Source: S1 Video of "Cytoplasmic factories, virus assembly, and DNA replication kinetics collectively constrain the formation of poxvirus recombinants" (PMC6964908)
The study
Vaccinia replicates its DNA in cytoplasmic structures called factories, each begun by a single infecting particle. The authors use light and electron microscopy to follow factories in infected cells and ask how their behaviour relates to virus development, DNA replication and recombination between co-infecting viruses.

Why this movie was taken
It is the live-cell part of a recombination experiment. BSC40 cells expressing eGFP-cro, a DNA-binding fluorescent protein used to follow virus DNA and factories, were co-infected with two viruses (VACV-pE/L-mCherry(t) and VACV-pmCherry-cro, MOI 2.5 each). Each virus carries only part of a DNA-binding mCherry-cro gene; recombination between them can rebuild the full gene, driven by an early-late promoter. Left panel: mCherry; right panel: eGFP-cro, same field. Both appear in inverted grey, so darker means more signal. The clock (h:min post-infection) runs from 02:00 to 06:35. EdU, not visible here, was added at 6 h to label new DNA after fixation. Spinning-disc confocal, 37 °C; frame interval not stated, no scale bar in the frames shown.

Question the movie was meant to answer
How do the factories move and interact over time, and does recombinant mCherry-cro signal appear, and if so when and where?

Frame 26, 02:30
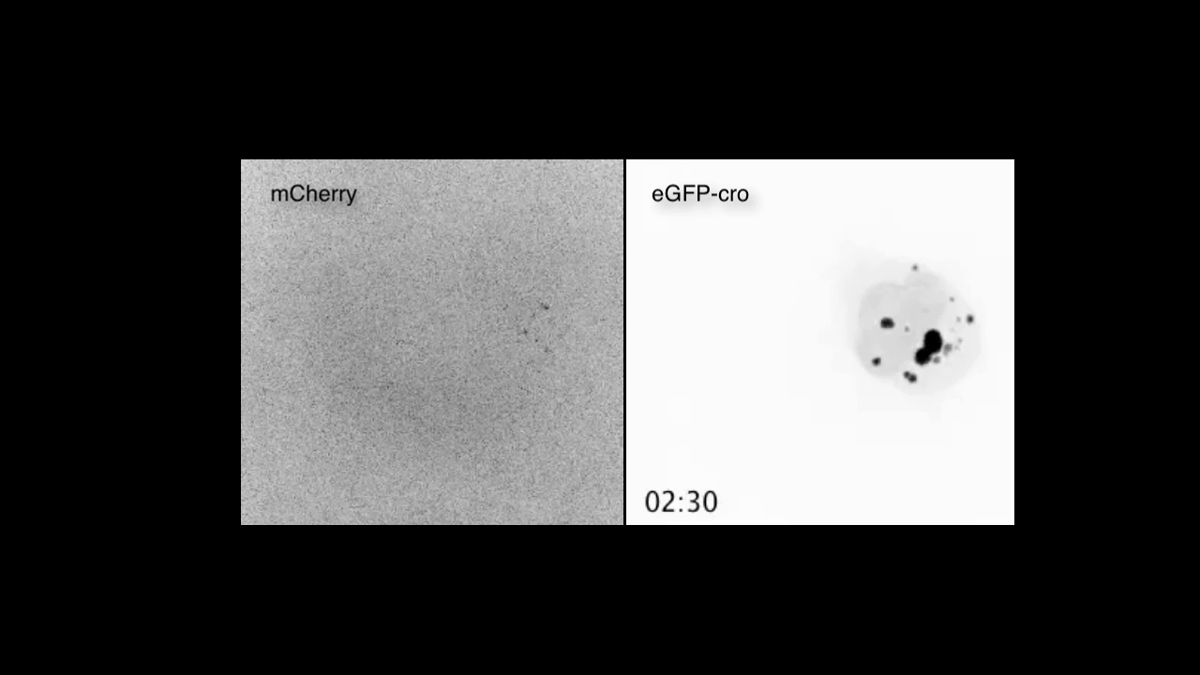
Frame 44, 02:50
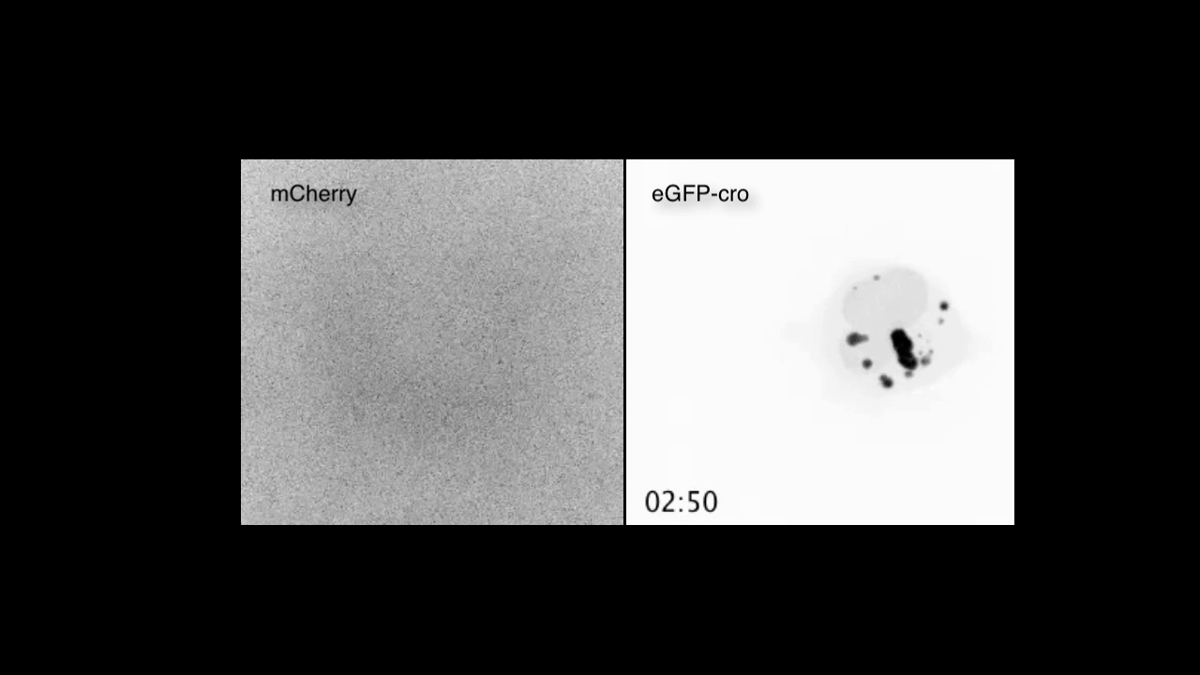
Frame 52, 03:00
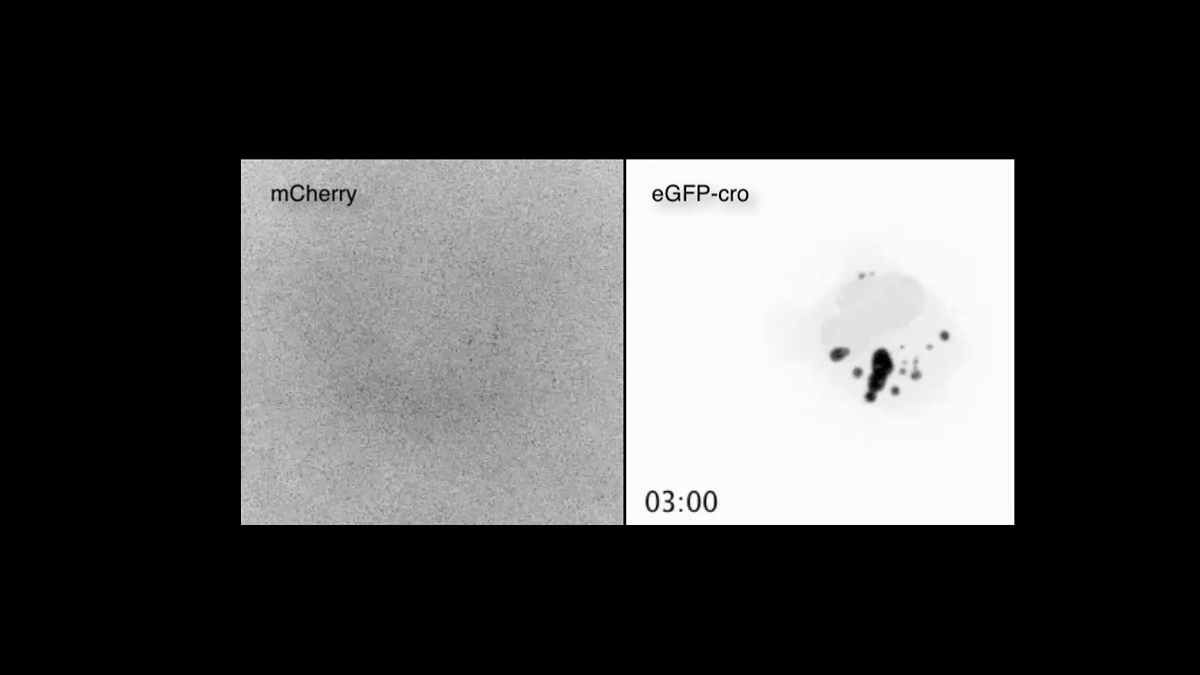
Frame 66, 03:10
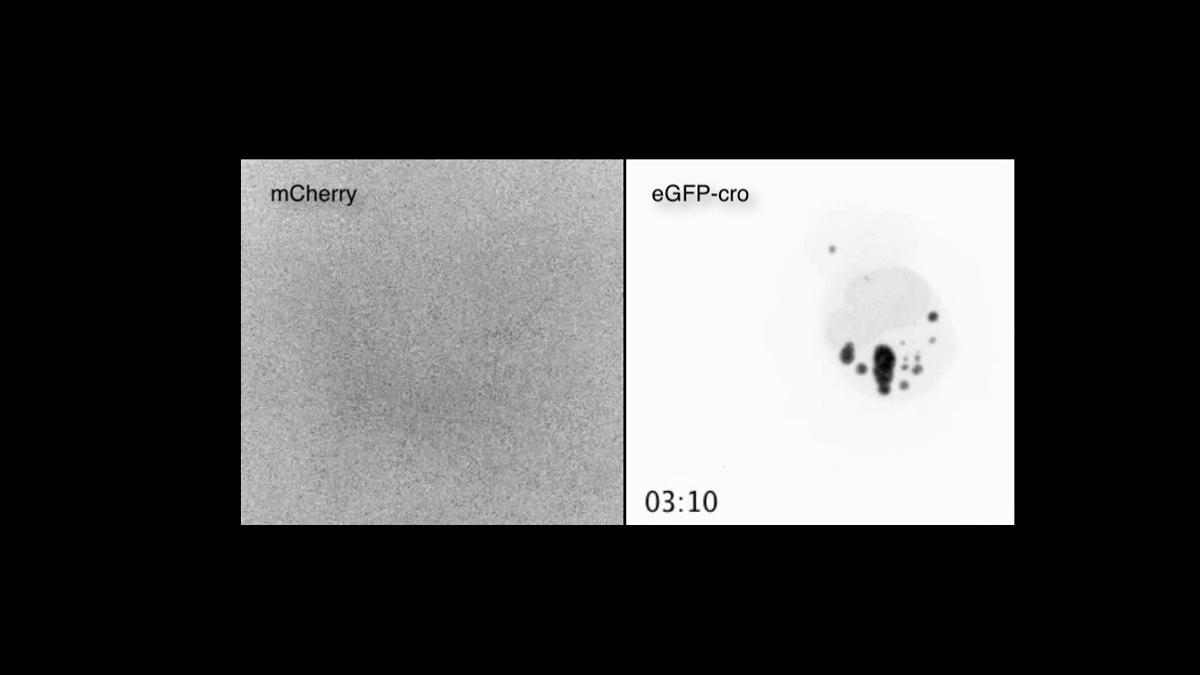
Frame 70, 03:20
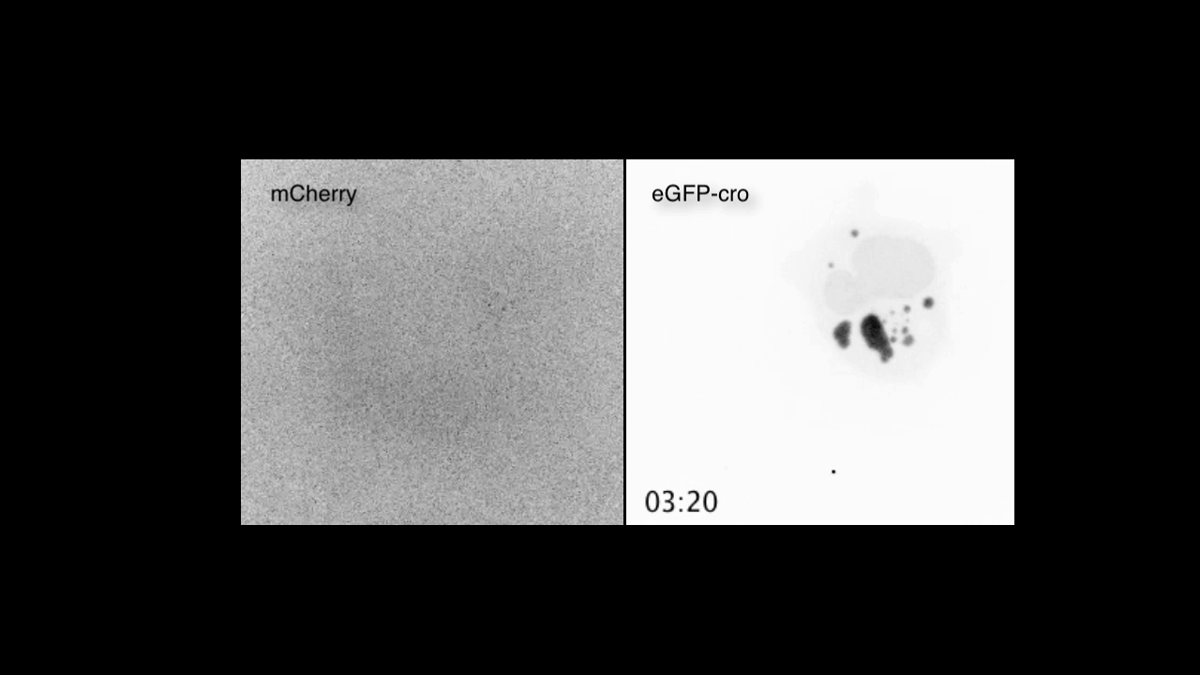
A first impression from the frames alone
The longest-lived factory contact is probably the one that comes apart, while a partner that arrived two hours later stays and rounds up. Seen: the large pair touches by 02:20 and stays one lumpy, waisted body through 03:50-04:00. It packs into a round mass at 04:10 and reopens into two lobes at 04:20. The oval factory joins one end at about 04:10-04:20. The join that narrows to a bridge at 05:20-05:40 and a thin seam at 06:00 is the one between those two lobes, not the one with the latecomer. The latecomer and its neighbour instead look like a single broad body at 06:10. Inference: if the lobes descend from the original pair, contact lasted about three hours without erasing the boundary, much longer than the hour counted in the notes. Contact time would then be a poor predictor of mixing. Partner identity, wrapping ER membrane or the state of each surface may matter more. This bears directly on recombination, because the longest encounter need not be the productive one. Lineage is uncertain at 03:30-04:10, when the tail thickens, small foci are lost and the body may tilt.

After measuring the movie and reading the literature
A merged virus factory narrows to a bridge
In one vaccinia-infected cell, a joined body of virus factories narrowed to a thin bridge about three hours after its first parts touched, while a later-arriving factory stayed joined, but the movie cannot show that the two lobes are the two factories that first met.

The decisive tests cannot be run on this file: tracking in three dimensions, and a label for each genome or for membrane. What can be measured is shape, in one cell, and that shows one narrowing event.

Two large vaccinia factories are apart at 02:10 and touch at 02:20. The display is saturated until about 03:00, but from 03:20 to 04:20 no dip separates the two parts of the body. An oval factory touches one end at 04:10. From 05:20 the other join weakens: signal at the waist falls to 0.63 of lobe brightness at 06:00 and the neck from 25 px at 04:40 to 8-16 px. In the same images the latecomer's join stays at 0.95-1.02, so bleaching or contrast is not the cause. The same measure finds the separate pair at 02:10, and in S4 a pair that goes from 0.12 before contact to 0.95-1.01 after fusion.

The first reader's wording is too strong. A bridge at 0.71-0.79 remains at 06:10-06:35, so the lobes never come apart. The narrowing is uneven, the latecomer's own neck is as narrow at 05:00-05:20 and 05:50, and that end does not settle into a round body.

Lineage is the weak link. Between 04:00 and 04:10 the body packs up and that interval registers worst. The brightest spot passes from the old head to the upper right lobe, and 7 of 8 landmark fits to 04:20 agree, which favours a new waist through the old head. But the fits are loose, one of eight disagrees, the area shares match the original pair, and the brightness reversal does not last. I put a new waist at about 50%, the original boundary at 30% and projection at 20%. The claim that the longest contact is the one that reopens is therefore unproven, and its link to mixing is untested. Recombinant mCherry rises in all three bodies, as the same group reported for all factories in 2016, so it favours neither partner.

None of the 3 other movies shows narrowing after joining; they are short. The paper says only that factories in S1 'collide and mix'; Fig 3A shows the two lobes without comment. It does argue that fusion is often incomplete and that trapped material and dense viroplasm hinder mixing. A review reports that later fusion gives poorer mixing, against the reader's suggestion. What is left is one undescribed late narrowing, a modest case of known incomplete fusion.

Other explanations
1. The lobes are the original pair and their boundary survived about three hours (about 30%). For: waisted two-part shape up to 04:00 and two lobes again at 04:20-04:30; matching area share; EM in the paper shows a band along the old contact plane over an hour after contact (Fig 8C). Against: bright spot and most landmark fits; packing at 04:10.
2. Tilt in projection makes separate factories look joined, or one body look waisted (about 20%). For: the paper says projections hide boundaries, and its S4 pair lay at different depths (Fig 8B). Against: the waist develops over several time points rather than in one jump, but without z-stacks this is not excluded.
3. Bleaching, display or repeated frames: rejected. The ratio is internal to each image and the A-L signal dip stays near 1 in the same images.
4. The latecomer contact is the productive one for recombination: no support. mCherry rises in all three bodies within the same images, and the reporter protein may move between factories.

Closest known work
Nearest: PMC6964908 (source, opened). Same cell; reports incomplete fusion, trapped material and poor mixing. Left as new: the late narrowing of an already joined body, in one cell, which it does not describe.
PMC4985154 (2016, opened in parts): same cross; factories fuse early, recombinant signal comes late and simultaneously in all factories, ER marker subdivides fused factories; cites earlier FISH with genotypes segregated after merging. No late narrowing in the passages read.
PMC9415595 (2022 review, passages read): later fusion gives less mixed genotypes by FISH, against the idea that a latecomer mixes better, although it measures time of fusion, not duration of contact.
The original FISH paper (ref 28 of the source) was not found in the open collection and not read. PMC9147375 (herpesvirus compartments, abstract only) is a possible parallel, not opened.

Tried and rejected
Tests the claim needs that cannot be run here: tracking in the z-stacks, genome-specific label, membrane marker, DNA exchange across the waist, repeat cells. Lineage was tested in 2D only, with a mixed result.
Watershed seams moved between frames and hand-drawn split fractions depended on the line (0.35-0.41 for the tail at 03:50-04:00, 0.45 at 04:30 for the smaller side), so area cannot decide lineage. Whole-field registration found almost no rotation but fitted 04:00-04:10 badly; this disagrees with the landmark rotation. First crops missed the panel. The S3 frame 108 seed missed the factory and was discarded; saturated S3 values were not interpreted. mCherry was not background-subtracted and cannot test mixing.

